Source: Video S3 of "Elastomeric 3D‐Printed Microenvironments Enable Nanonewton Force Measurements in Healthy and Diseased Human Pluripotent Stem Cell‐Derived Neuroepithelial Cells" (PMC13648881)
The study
The authors print soft silicone-like (IP-PDMS) scaffolds with thin suspended beams, thin the beams by chemical etching, and culture human iPSC-derived neuroepithelial stem cells on them, from healthy donors or patients with a TSC2 mutation, to measure cell forces.

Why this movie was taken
It is one of the time-lapses (Videos S3–S8) from the live confocal experiment. Red is F-actin in living cells (SPY650-FastAct); blue is autofluorescence of the printed scaffold. Each scaffold has a central pillar and outer support pillars (about 20 µm wide), beams about 70 µm long between them, and three sets of short micropillars on a pedestal. Cells were plated about 24 h before staining. Z-stacks were taken over 64 h: every 4 h for 16 h, every 2 h for 28 h, then every 4 h for 20 h. Whether these cells are control or TSC2 is not stated. The scale bar appears to read 20 µm; the printed clock is not legible here. The right part of the frame is black.

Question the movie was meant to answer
How do the cells interact with the scaffold over time, and does the shape of the beams change?

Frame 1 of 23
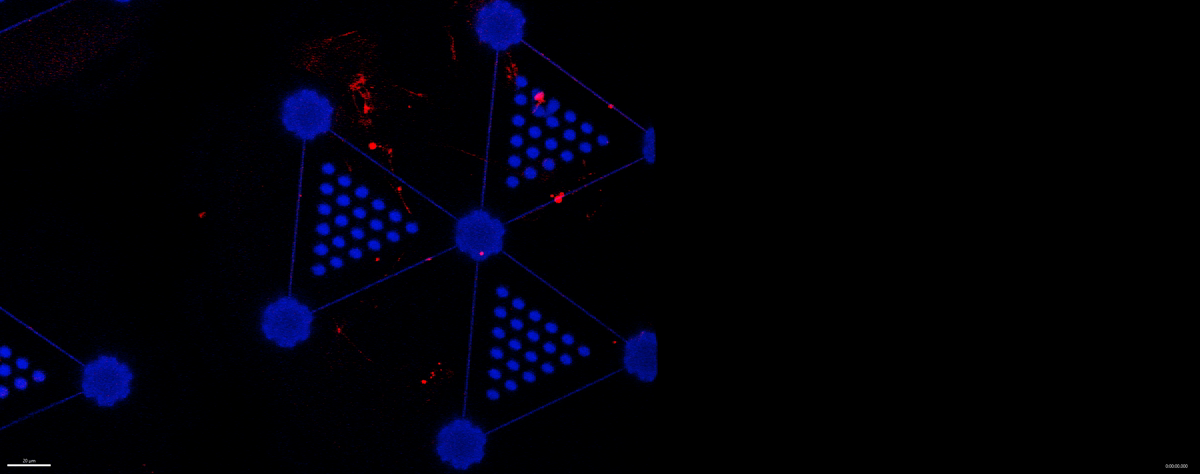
Neuroepithelial stem cells, the precursors of neurons and glia, are living here among soft silicone pillars joined by suspended beams. These cells adhere through integrins, extend actin-rich protrusions, and use myosin II to pull on whatever they grip, including one another through cadherin junctions. A beam that is pulled should bow, and its known stiffness turns that bending into a force. Loss of TSC2 releases mTORC1, which drives growth and, in other cells, alters actin and adhesion, but this line's genotype is not stated. SPY650-FastAct reports filamentous actin in the living cells.

About a day after plating, the cells have barely engaged the scaffold. The richest F-actin lies in an irregular, partly fibrous patch beside one outer pillar, probably a spread cell or small group. Thin actin-bearing strands, some beaded, reach toward and across the nearby beams, and are probably protrusions or retraction fibres. Compact bright spots on beams and among the micropillars could be rounded cells, small adhesions or debris. All visible beams run straight between their pillars, so no sideways pull large enough to bend them is evident. Since the dye may still be loading, faint actin need not mean few cells; this frame is the baseline.

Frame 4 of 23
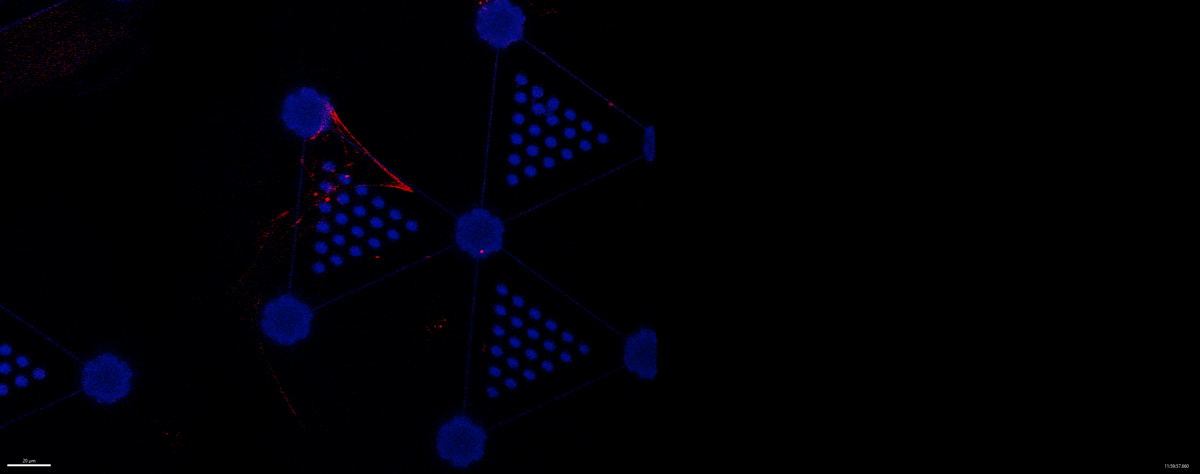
Over about 12 hours, the cells have moved from loose contact to anchoring across the scaffold. F-actin first appeared over the outer pillar beside the original patch, then spread along its beam toward the central pillar and among the micropillars. It has now gathered into a bright, inward-curving cable from the pillar to a point partway along the beam, with a second strand running back to the micropillars. In other adherent cells, such arcs form where actomyosin tension along a free edge, held between adhesions, balances contraction of the cell body. The cells here are probably doing the same, although myosin and adhesions are unlabelled.

The gripped beam still looks straight, so any pull is too small, too well balanced or directed too much along the beam to bend it visibly. Other fibres now cross the left beam, suggesting continued exploration. Actin clusters around the neighbouring triangle have largely gone, probably through migration or detachment, while the unmoving spot on the central pillar is more likely debris.

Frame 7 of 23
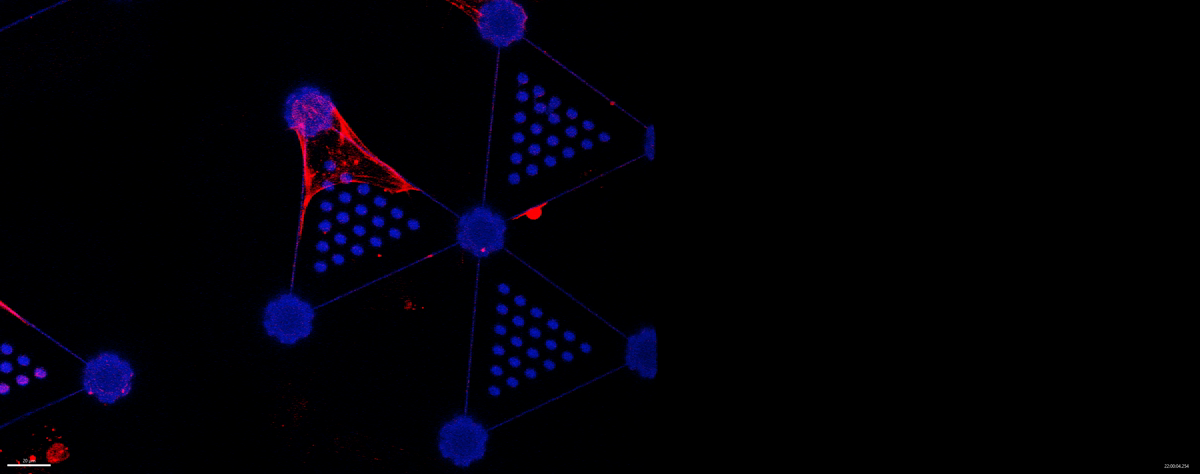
The cells have turned a one-sided anchorage into a suspended, three-cornered actin network, held at the outer pillar and on both of its beams. F-actin first lined both beams while the loose strands beyond the left beam faded and then vanished, probably by retraction. Thick bundles now run along the beams, joined by an inward-curved edge above the first micropillars. Such an edge suggests that actomyosin is pulling the beams toward each other, with strain gathered at the corners.

The left beam gives the first sign of that force: it bows inward by about 1 µm beside its corner, and it was already bent two hours earlier, at about 20 h. The right beam moves by no more than about 0.2 µm, close to measurement error, so the net sideways pull on it is smaller. Because scaffold autofluorescence also jumped, the sudden brightening cannot be read as actin assembly alone; the architecture and the bent beam are safer evidence.

Beyond the central pillar, a compact, actin-rich body now sits on a beam with a tapered tail along it, where signal had been faint. It is probably a cell clinging or migrating there.

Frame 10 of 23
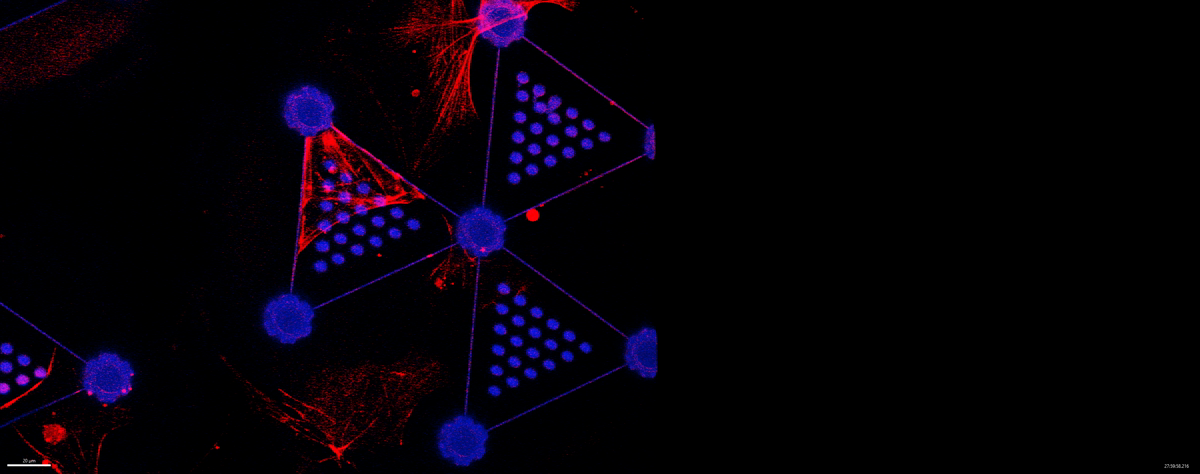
The suspended network remodels its anchorage over about six hours, moving off the outer pillar and deeper into the triangle. F-actin over the pillar fades, the edge that arched outside the right beam now lies along it, and the lower edge advances in steps past more micropillars, its left foothold sliding down the beam. By the end, oblique bundles fan from near the pillar to this taut edge, probably actomyosin cables sharing load across new adhesions. The left beam stays bowed inward by about 1 µm for most of this time, easing to about 0.6 µm at the end, and the right beam bows inward by roughly 0.3–0.7 µm. The sheet is therefore drawing its two beams toward each other.

Other cells have spread outside the triangles. One sends a fan of straight fibres from the upper pillar, mostly appearing in the last two hours; another widens near the lower pillars, probably on the floor. Actin-channel signal also rises on bare beams and micropillars, so some brightening is not assembly.

The cell on the beam beyond the central pillar lost its tail early and stayed round and still, so it was not migrating; it is probably detaching or dying, since mitotic rounding rarely lasts this long.

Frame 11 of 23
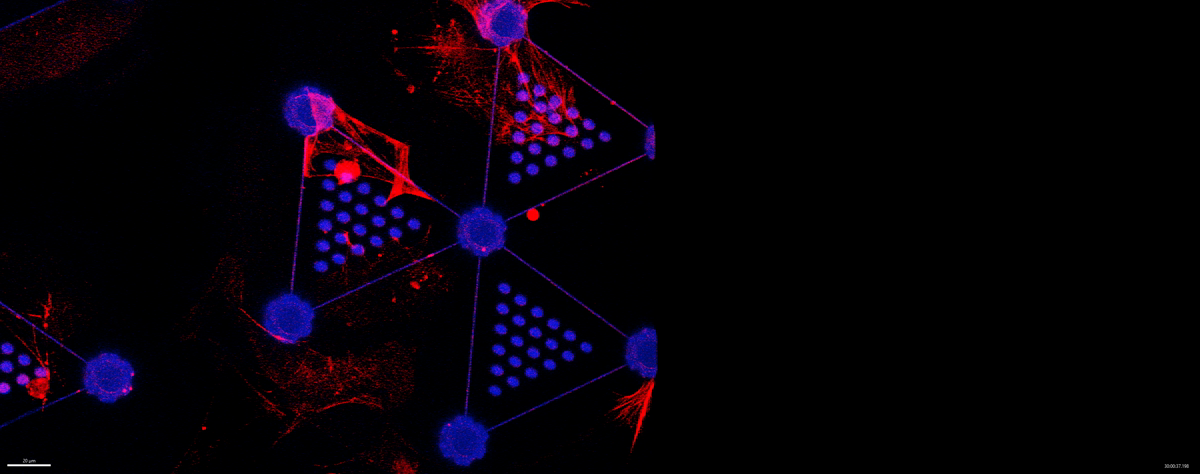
Within about two hours, the suspended network abandons its advance. The cells release their deep footholds in the triangle, and the left anchorage now ends close to the outer pillar. F-actin again covers part of that pillar, and a new lobe with thick, straight-edged bundles extends outside the right beam. Its sharp outer corner suggests a hold on something unseen, perhaps the floor or another cell. Such rapid exchange of footholds probably means adhesions are turning over while actomyosin gathers the released sheet toward the remaining anchors.

The beams report the release. The left beam springs back from about 0.6 µm of inward bow to about 0.2 µm, and the right beam, which now has actin pulling on both sides, returns to straight within error. The earlier curves were therefore mostly elastic, held by a live pull rather than permanent damage to the beams.

A compact, actin-rich body about 12 µm wide now sits by the first micropillars, with thin strands on either side. It may be a cell rounding for division, detaching or dying; one frame cannot decide.

At the upper pillar, the fan of straight fibres is gone and a meshwork reaches over the neighbouring micropillars, probably the same cell repositioning across the beam.

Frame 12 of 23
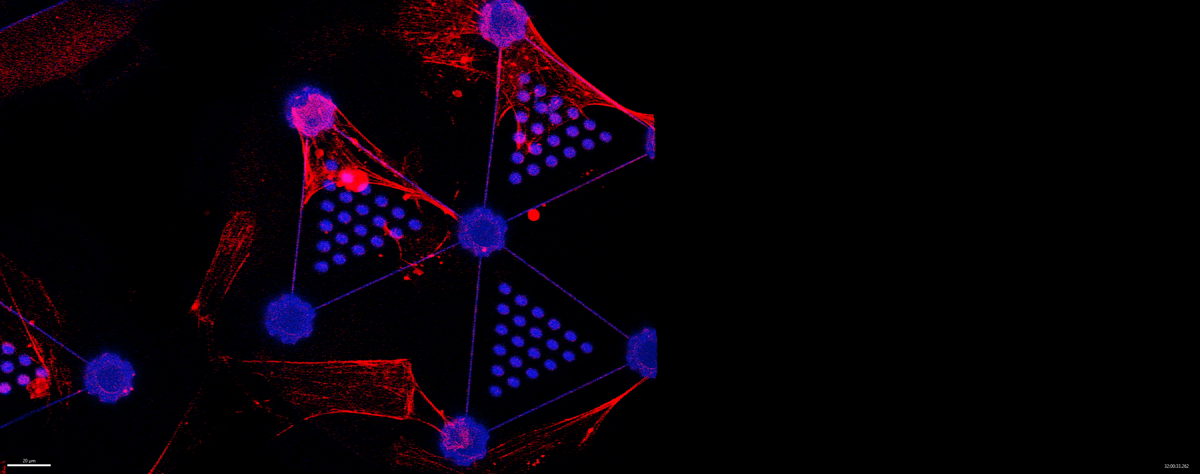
The suspended network re-anchors along its scaffold within about two hours, so its retreat was temporary. Its outer lobe has lost its corner hold, while F-actin bundles now follow the right beam almost to the central pillar, and the left foothold has moved back down its beam. The bundles converge into an inward-curved edge, probably because actomyosin pulls the sheet taut between renewed adhesions; the left beam bows inward again, by about 0.5 µm.

The upper cells make a similar transition. Their meshwork becomes a web between two beams, edged by a thick cable reaching the next outer pillar. Both beams of that web now bend toward it, the left one by about 0.6 µm and the outer one by about 0.4 µm, the first load seen on this triangle. Near the lower pillars, another cell now shows straight, bundled margins, with a strand tethering it to a pillar.

The compact body persists beside the first micropillars, making brief mitotic rounding less likely, though not excluded. The beams bend little for such large spans, probably because much of the load is carried by pillars, directed along the beams or balanced across them.

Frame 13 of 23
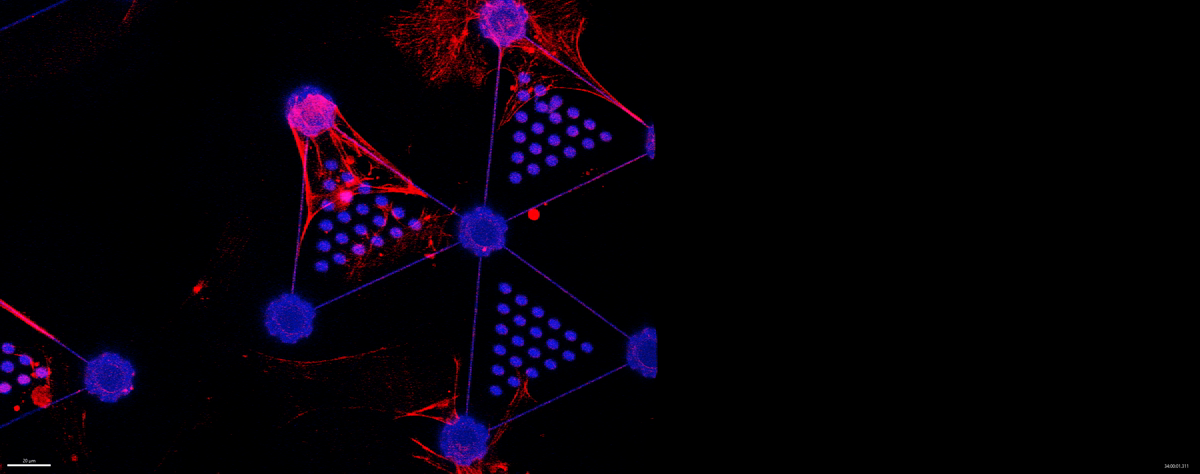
The suspended network pushes its foothold further down the left beam while shortening its hold on the right one, so it is still trading anchors rather than settling. A thick F-actin cable leaves the outer pillar outside the left beam, crosses it, stands inward at the sheet's corner and rejoins the beam lower down. It is probably held off the beam by actomyosin tension between remaining adhesions. Both beams bow modestly toward the sheet, the left by about 0.4 µm and the right by about 0.6 µm, so its pull remains live but shared.

The compact body has shrunk to a small core within a web of bundles, which weakens the idea of simple detachment. The cell may be respreading, possibly after division, although no daughters can be identified. Nearer the central pillar, spiky F-actin spreads among the micropillars where thin strands lay before, probably from a newly spreading cell.

The cell below the triangle has lost its straight edge and corner hold; its margin now curves inward, consistent with lost adhesion. Several cells outside the triangles dim together, so a focus change may contribute. At the upper pillar, the web withdraws while a radial fan spreads outside; the outer beam returns to straight and the left one eases, as expected when load is removed.

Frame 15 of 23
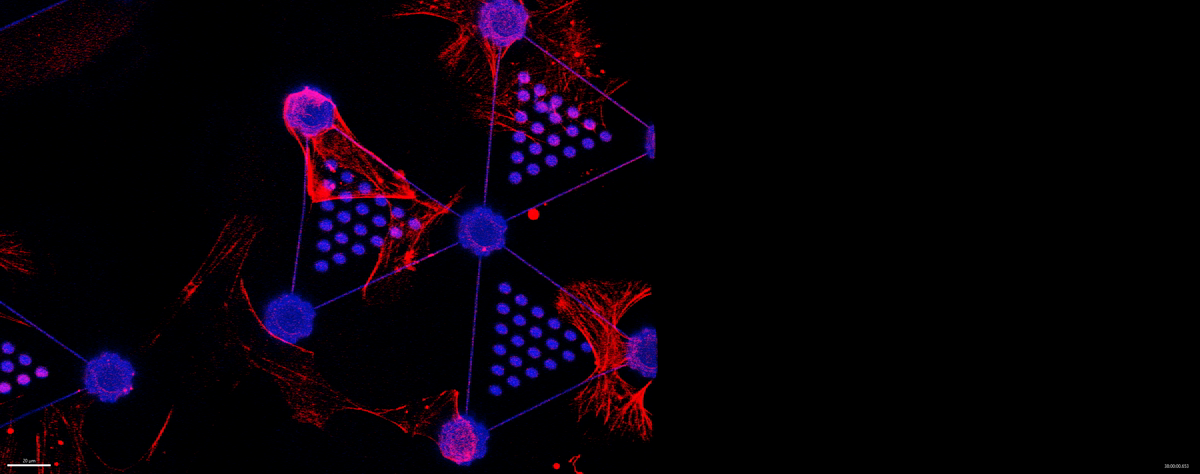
The cells are colonising new pillars and, for the first time here, pulling a beam well over 1 µm out of line. Over about four hours, the suspended sheet first pulls its bright core into its left corner, then gives up the foothold lower on the left beam, and its curved edge becomes a straight, heavy cable spanning to the right beam. As that cable forms, the left beam goes from nearly straight to about 1.5 µm of inward bow, greatest where the cable meets it, and the right beam bows in by about 0.8 µm. A contractile cable hauling its two ends together would do this.

The triangle below the central pillar gains its first large anchorage. A taut arc first runs from the lower pillar to the tip micropillar; within two more hours it is gone, and thick F-actin bundles cross both beams beside the right-hand pillar, with radial fans outside. The lower of these beams bends inward by about 0.9 µm at the new hold. Probably the same cell moved across, although entry from beyond the imaged edge is possible.

Toward the central pillar, the spiky actin organises into bundles reaching two beams, supporting a newly spreading cell. Below, a tailed, broad-fronted cell gives way to a sheet bridging two pillars. At the upper pillar, the bundle along the left beam disappears and that beam shifts from slightly inward to about 0.6 µm outward, toward the fibres now outside it.

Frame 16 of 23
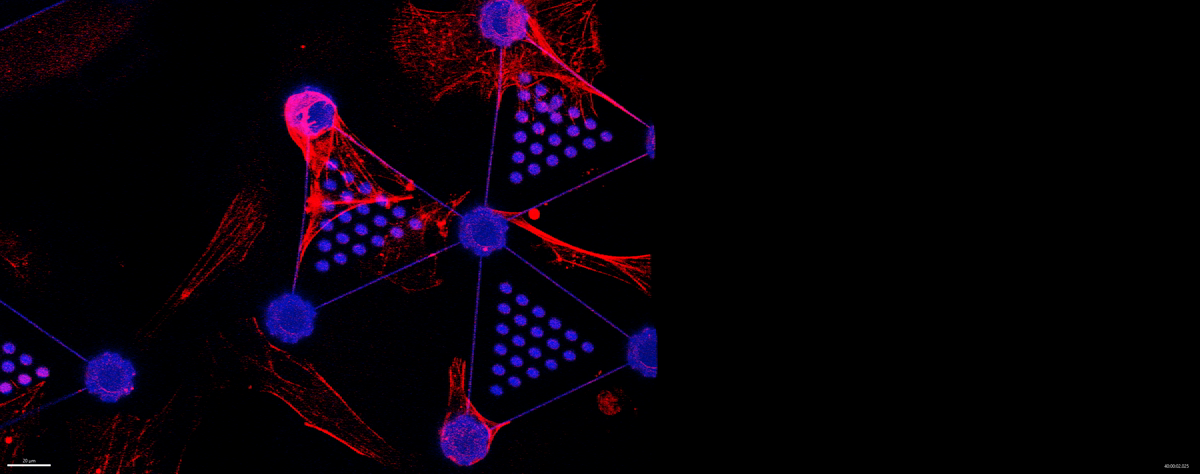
The cells again exchange one anchorage for another within about two hours, so "colonising" was too strong for the right-hand pillar: that hold was brief. Its bundles and fans are gone, leaving a faint round patch nearby, and the beam they had bent by about 0.9 µm is straight again, an elastic recoil that confirms the hold was pulling. A thick F-actin cable now grips the central pillar and its adjoining beam, then sweeps outward and splays beyond the imaged edge. The same cell may have swung across, or a neighbour may have arrived. Its smooth curve suggests actomyosin tension between adhesions, yet the beams near it stay straight, so the pillar probably takes its load.

The suspended sheet regains its lower left foothold, its straight cable thins, and F-actin gathers on the outer pillar. It keeps the left beam bowed inward by about 1.6 µm, so it has changed its anchors without relaxing. The newly spreading cell near the central pillar loses its bundles and shows a faint, rounded margin below the beam, probably as adhesions turn over.

The sheet bridging the lower pillars separates: one part becomes a spindle with parallel bundles, while another grips the lower pillar and its beam. At the upper pillar, a thick cable returns along the outer beam as the fan becomes a meshwork; the left beam is now drawn inward by about 1.1 µm near the meshwork and the outer beam by about 0.6 µm.

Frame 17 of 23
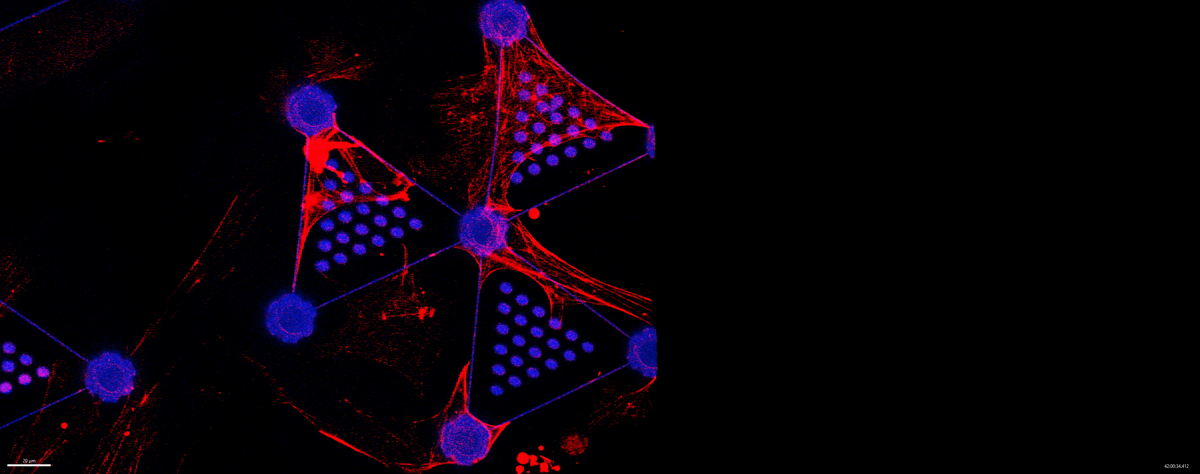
The upper cells turn a local grip into a sheet filling most of their triangle within about two hours. F-actin fibres now run from the upper pillar between the micropillars and down the left beam to the central pillar, and an inward-curved cable reaches the right-hand pillar. Smaller fibres outside the left beam suggest that cells, perhaps more than one, straddle it.

The triangle's outer beam now bows inward by about 2 µm, the largest deflection so far, up from about 0.6 µm two hours ago. It bends toward the sheet, as expected if actomyosin pulls on it from one side, since almost no actin lies outside it. The left beam bows inward too, by about 1.5 µm, although actin lies on both sides, so the sheet within the triangle is outpulling the fibres outside.

The cable at the central pillar broadens into a fan across the next beam, with arcs entering the triangle below, so this hold has strengthened. The older suspended sheet retracts from its outer pillar and gathers around a brighter core, keeping both beam anchors, but its left beam relaxes from about 1.6 to 0.5 µm: anchorage is kept while tension on it falls. New bright globules near the lower pillar may be fragments of a dying cell.

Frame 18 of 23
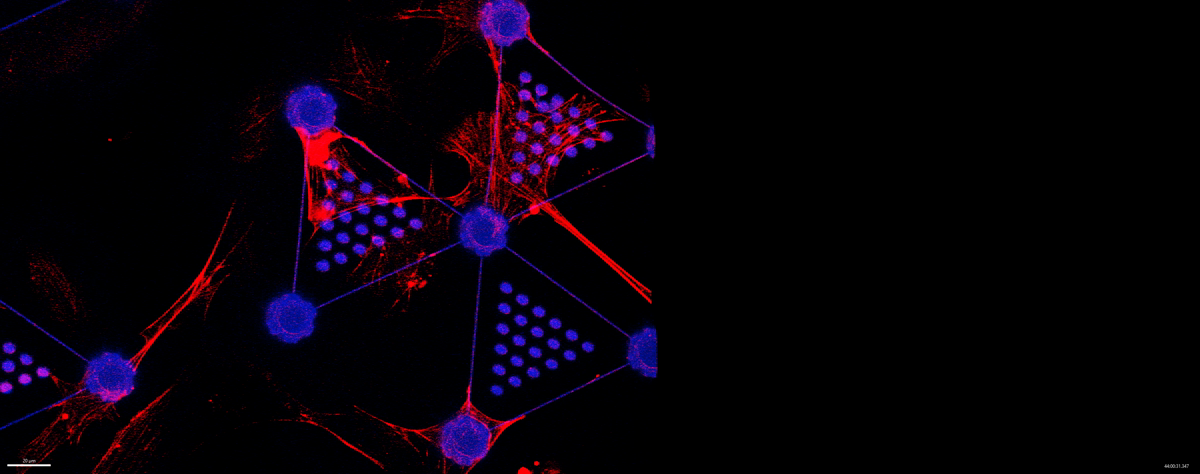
The upper cells let go of most of their outer beam and swing toward the central pillar within about two hours. Their F-actin now ends in spikes among the micropillars, with a broad fan straddling the left beam, whose inward bow eases from about 1.5 to 0.9 µm. The outer beam keeps its inward bow of about 2 µm, with a slightly sharper bend, after most of this actin leaves. A few thin spikes still reach close to it near the right-hand pillar, and a narrow strip of actin remains beside the upper pillar, so fine fibres may still be holding it. A beam left slack or stretched would look the same, and this frame cannot separate them.

Separate groups also appear to link up. The suspended sheet extends a cable across its right beam, continuous with a curved edge of the upper fan. On the other side, the fan at the central pillar has collapsed into a thick, straight cable that meets the upper sheet at a beam. Cadherin junctions could carry tension through such links, although the cells may only overlap. The crossed beams show no clear kink, and the suspended sheet's left beam is almost straight again, so that sheet pulls its old anchor only weakly.

Near the left scaffold, a spindle cell now anchors its bundles at the pillar. The bright globules have mostly gone, consistent with loose debris.

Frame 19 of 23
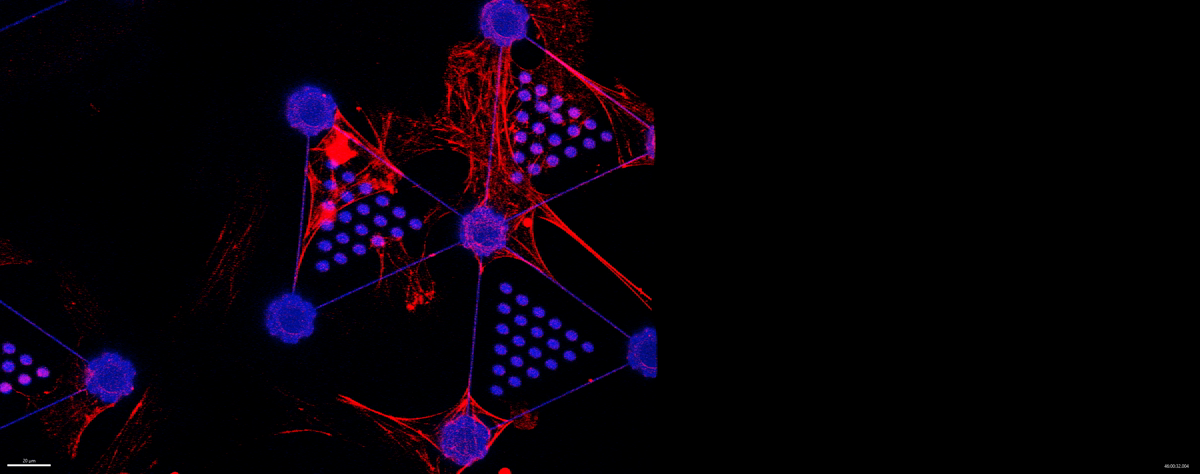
The upper cells move most of their F-actin out of their triangle within about two hours, building a sheet outside the left beam. Long bundles now run beside that beam from the central pillar toward the upper one, while actin among the micropillars thins. The left beam straightens from about 0.9 to 0.2 µm of bow, as its load becomes more even on both sides.

The outer beam springs straight, losing all of its roughly 2 µm bow, even though the cells regain it and an inward-curved cable reaches the right-hand pillar. Its curve was therefore elastic and held by a live pull, not slack or permanent strain. Actin now lies on both sides of it, so the net sideways pull, rather than how much actin touches a beam, seems to set its bend.

The cable linking the suspended sheet to the upper cells is gone, so that junction was transient or only an overlap. The two groups now approach farther out, through spiky, less aligned fibres. The suspended sheet has extended its left foothold almost to the lower pillar and again bows that beam inward, by about 0.7 µm, while its bright core shifts away from it.

The cable beside the central pillar fans again, with curved edges reaching two beams and the triangle below. Actomyosin probably tensions these edges, but those beams move by only 0.3–0.4 µm. Near the left scaffold, the spindle cell loses its bundled hold.

